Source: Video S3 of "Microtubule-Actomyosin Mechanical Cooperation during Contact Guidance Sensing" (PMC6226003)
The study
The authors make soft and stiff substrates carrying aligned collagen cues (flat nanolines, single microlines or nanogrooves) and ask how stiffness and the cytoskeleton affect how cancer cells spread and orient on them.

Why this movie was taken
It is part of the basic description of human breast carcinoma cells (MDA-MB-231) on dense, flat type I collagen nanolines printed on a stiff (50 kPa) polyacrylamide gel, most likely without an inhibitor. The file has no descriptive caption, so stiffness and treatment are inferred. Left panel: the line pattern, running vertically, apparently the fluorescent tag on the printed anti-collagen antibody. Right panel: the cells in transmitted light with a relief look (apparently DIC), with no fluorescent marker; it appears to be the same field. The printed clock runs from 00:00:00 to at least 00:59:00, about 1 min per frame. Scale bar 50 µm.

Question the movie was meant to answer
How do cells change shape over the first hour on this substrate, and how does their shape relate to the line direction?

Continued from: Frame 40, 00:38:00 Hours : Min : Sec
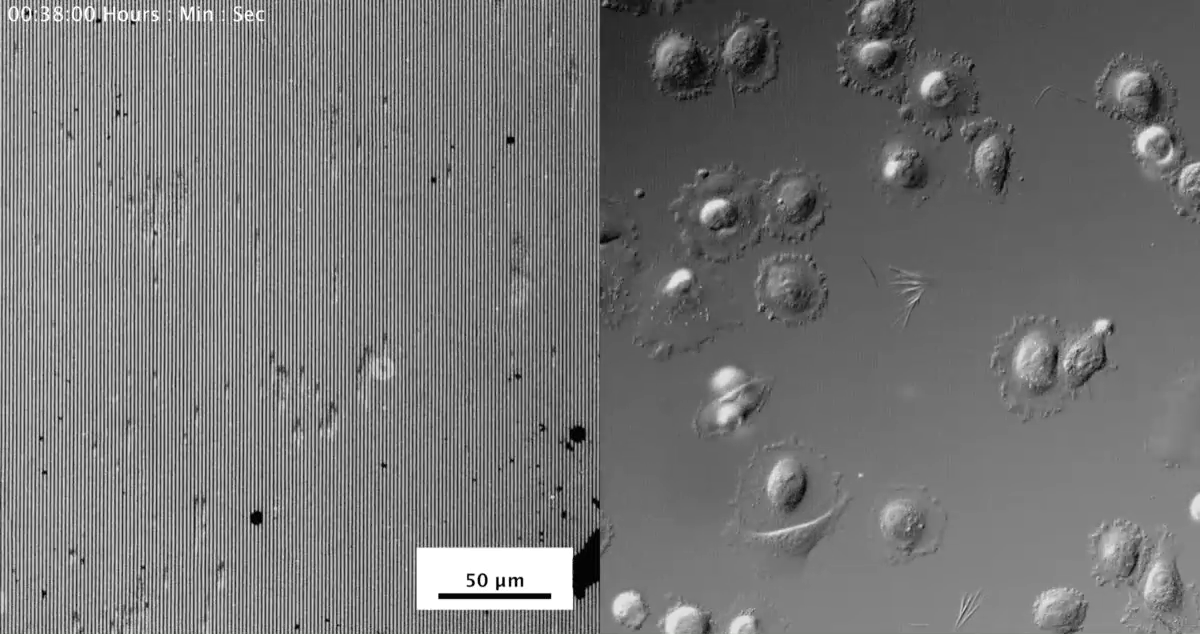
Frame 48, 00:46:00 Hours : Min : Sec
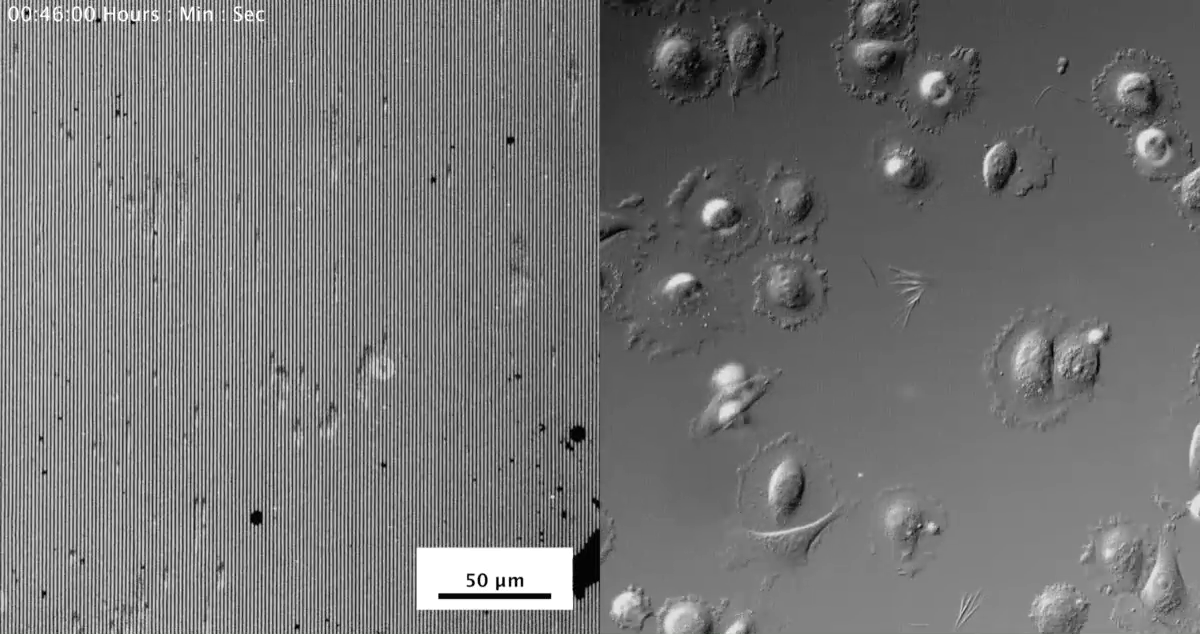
Protrusion is becoming one-sided, and in the upper-middle guidance candidate it turns across the collagen lines. The tapered cell starts a lateral lobe around 42 min; by 45–46 min it has a thin, scalloped fan on the right, while its compact body stays longer along the lines beside an almost skirt-free edge. Rac–Arp2/3-driven protrusion has probably concentrated on one side while actomyosin holds the other. A line-aligned body therefore does not set the direction of protrusion.

The lower-middle cell pulls in the lower part of its skirt around 38–44 min and pushes out rounded knobs at 41–44 min, one of which stays beside the body. The rest of its rim becomes fainter but keeps roughly the same radius, so this looks like local retraction with blebbing, probably driven by contraction, rather than loss of adhesion all round. In the right-hand pair, the slanted cell widens again and flattens against its partner along a straight contact that happens to run with the lines.

Alignment is mixed elsewhere: the lower-right cell sharpens into a cone along the lines and the upper lower-left cell's body narrows further, to about 24 by 16 µm, but the cluster below left of centre grows obliquely and many skirts stay round. Guidance is still not a population-wide response.

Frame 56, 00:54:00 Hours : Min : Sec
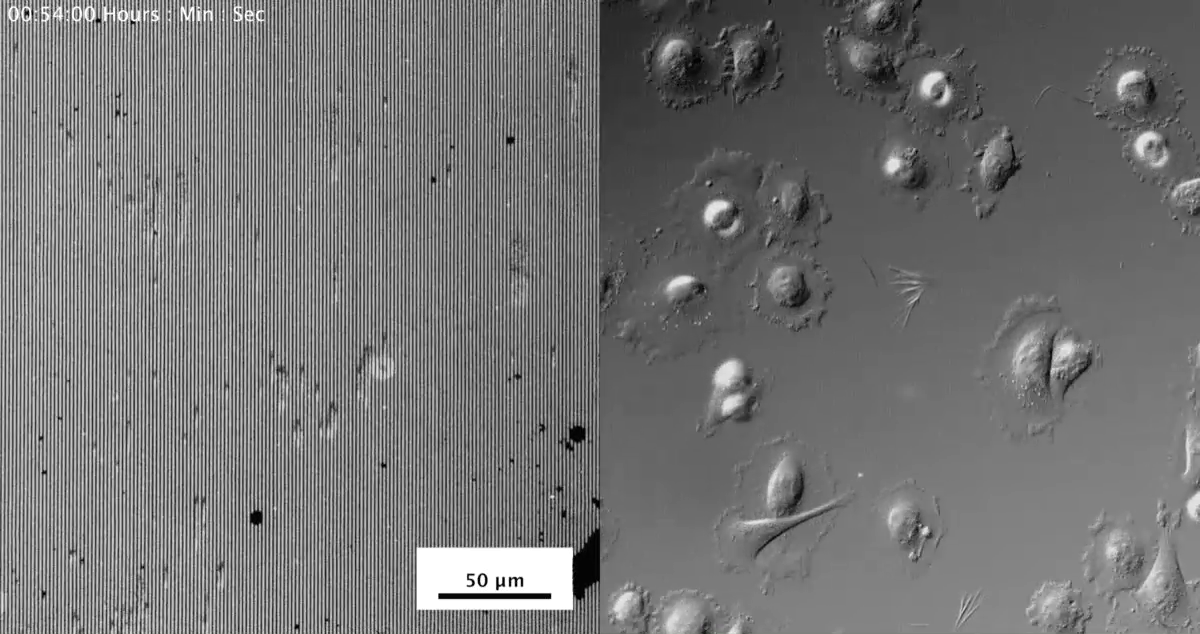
The upper-middle cell dismantles its off-axis protrusion and turns back toward the collagen lines. Its lateral fan becomes ragged by 49 min and withdraws by about 53 min, while a thin lobe extends from its lower end from 50 min; the body lies along the lines by 54 min, although faint skirt also opens on its left. Part of the change at its upper end is not protrusion: a drifting pair of small beads reaches that end at 48–49 min and stays there. Actomyosin probably stripped weak sideways adhesions while attachments along continuous collagen held. Repeated cycles like this could select an axis by trial and error, but one cell cannot show it.

The cluster below left of centre also loses its oblique tip and becomes compact. The lower-right cone keeps pointing along the lines.

Other cells still spread without that bias. The broad upper-left cell's neighbour opens a wide fan. In the lower-left pair, the lower cell draws into a straight, oblique body with a long tail crossing beneath the upper cell's body, probably under tension; the upper body keeps lengthening along the lines, to about 28 by 16 µm, so it elongates while the tail is still in place. The right-hand pair's small companion moves onto its neighbour by 52 min and remains as a rounded bump there, probably resting on top, as that neighbour narrows to a triangle.

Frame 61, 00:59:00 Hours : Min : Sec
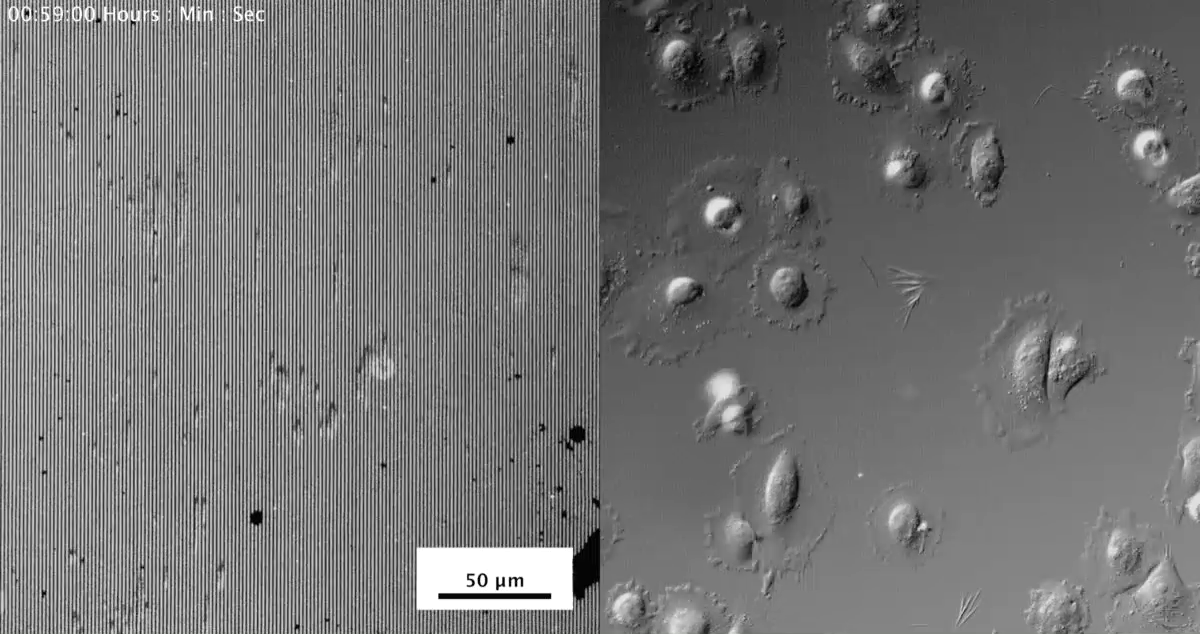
Contractile tension probably ends the lower-left cell's stretched shape abruptly. The tail of its oblique body shortens by 57 min and has snapped back at 58 min, leaving a small, compact cell to one side, joined to its neighbour by a short strand. Actomyosin probably pulled until the tail's far end detached. The thin lamella on the detached side stays in place around the upper cell, so much of it probably belonged to that cell. The upper cell's body, already elongated along the collagen lines, now measures about 33 by 15 µm; part of the gain may be a lower end that the tail had covered, and its lamella stays broad.

The upper-middle body stays aligned with the lines, reaching about 25 by 14 µm with a knobby surface, while the skirt on its left, opposite the earlier fan, spreads into a continuous margin by 59 min. Body axis and protrusion direction thus remain separable. The lower-right cone draws its tip back by roughly 8 µm at 58–59 min, leaving fine strands along the lines, but still points along them.

The lower-middle cell shows a nearly complete round skirt again by 57 min. In the cluster below left of centre, the upper cell blurs and shifts from 57 min, probably lifting off weak adhesions. After about an hour most cells still carry rounded skirts: spreading is widespread, but stable guidance is not.

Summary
MDA-MB-231 cells land on collagen nanolines rounded and blebbing (0–4 min), when cortical tension probably dominates shape. Arrivals are staggered, so contact ages differ. From about 6–9 min, attached cells replace blebs with thin, scalloped skirts; integrin binding to collagen and Arp2/3-driven actin probably support this, though no molecule is labelled. By 14–22 min many skirts are near-circular and about 30 µm across, and later attachers follow by 30–38 min. In some cells the dome shrinks as the skirt widens, suggesting that cell material is redistributed.

A few cells break symmetry. The lower-right cell tapers along the lines from 20–22 min and still does at 59 min, although its tip draws back about 8 µm. The upper-middle cell's body lies along the lines from about 20 min, yet it fans across them at 46 min and opens a skirt on the other side by 59 min. In the lower-left pair, the upper body elongates along the lines from about 34 min, and its neighbour's stretched tail recoils at 58 min. At 59 min most skirts remain broad and rounded.

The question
The movie answers the question partly. It clearly shows the shape sequence: round and blebbing (0–4 min), radial skirt (9–22 min), then local protrusion and retraction in some cells (20–59 min). The relation to the lines is weak: skirts at 14 and 38 min show no common axis, and only a few bodies lie along the lines at 59 min, most beside neighbours that could shape them. Stable, population-wide guidance is not seen within the hour.

The hour itself is probably not the only limit. In another of the paper's movies on nanolines, also with no printed treatment, many cells become spindles roughly along the lines by 30 min and most outlined cells are elongated by 60 min. Difference in stiffness, treatment or contact age could explain this. The paper cites its Video S3 beside its microtubule-disruption results, so nocodazole treatment here is a real possibility that the file does not settle. Microtubule loss would fit: in other cells it perturbs elongation and alignment on flat adhesive lines (PMC4850729), and higher contractility after microtubule disassembly is reported for breast carcinoma cells (PMC6244288). Without the treatment label, these round shapes should not be read as normal guidance on stiff lines.

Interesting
1. Cell bodies may align before lamellae. The upper-middle body and the upper cell of the lower-left pair lie along the lines within skirts that are round or point elsewhere. Internal tension or nuclear alignment might precede edge guidance; neighbours could also cause it. Confidence is low to moderate. Nuclear, actin, microtubule and paxillin imaging of isolated cells on lines and uniform collagen, with and without nocodazole, would test this.

2. Blebs may supply membrane for spreading. Lobes give way to skirts in the upper-left cell (7–9 min) and an upper-middle cell (11–14 min). The sequence is clear, but reuse is a guess. Membrane and cortical-actin labels, with Arp2/3 or myosin inhibition, could separate reuse from coincidence.

3. Neighbours may compete with the substrate for control of shape. The lower cell of the lower-left pair is stretched across its neighbour for over 30 min, then recoils at 58 min. The neighbour's elongation began well before, so release of that tail did not start it. Tension in the tail is plausible with moderate confidence. Laser cutting, traction imaging and junction markers would test it.

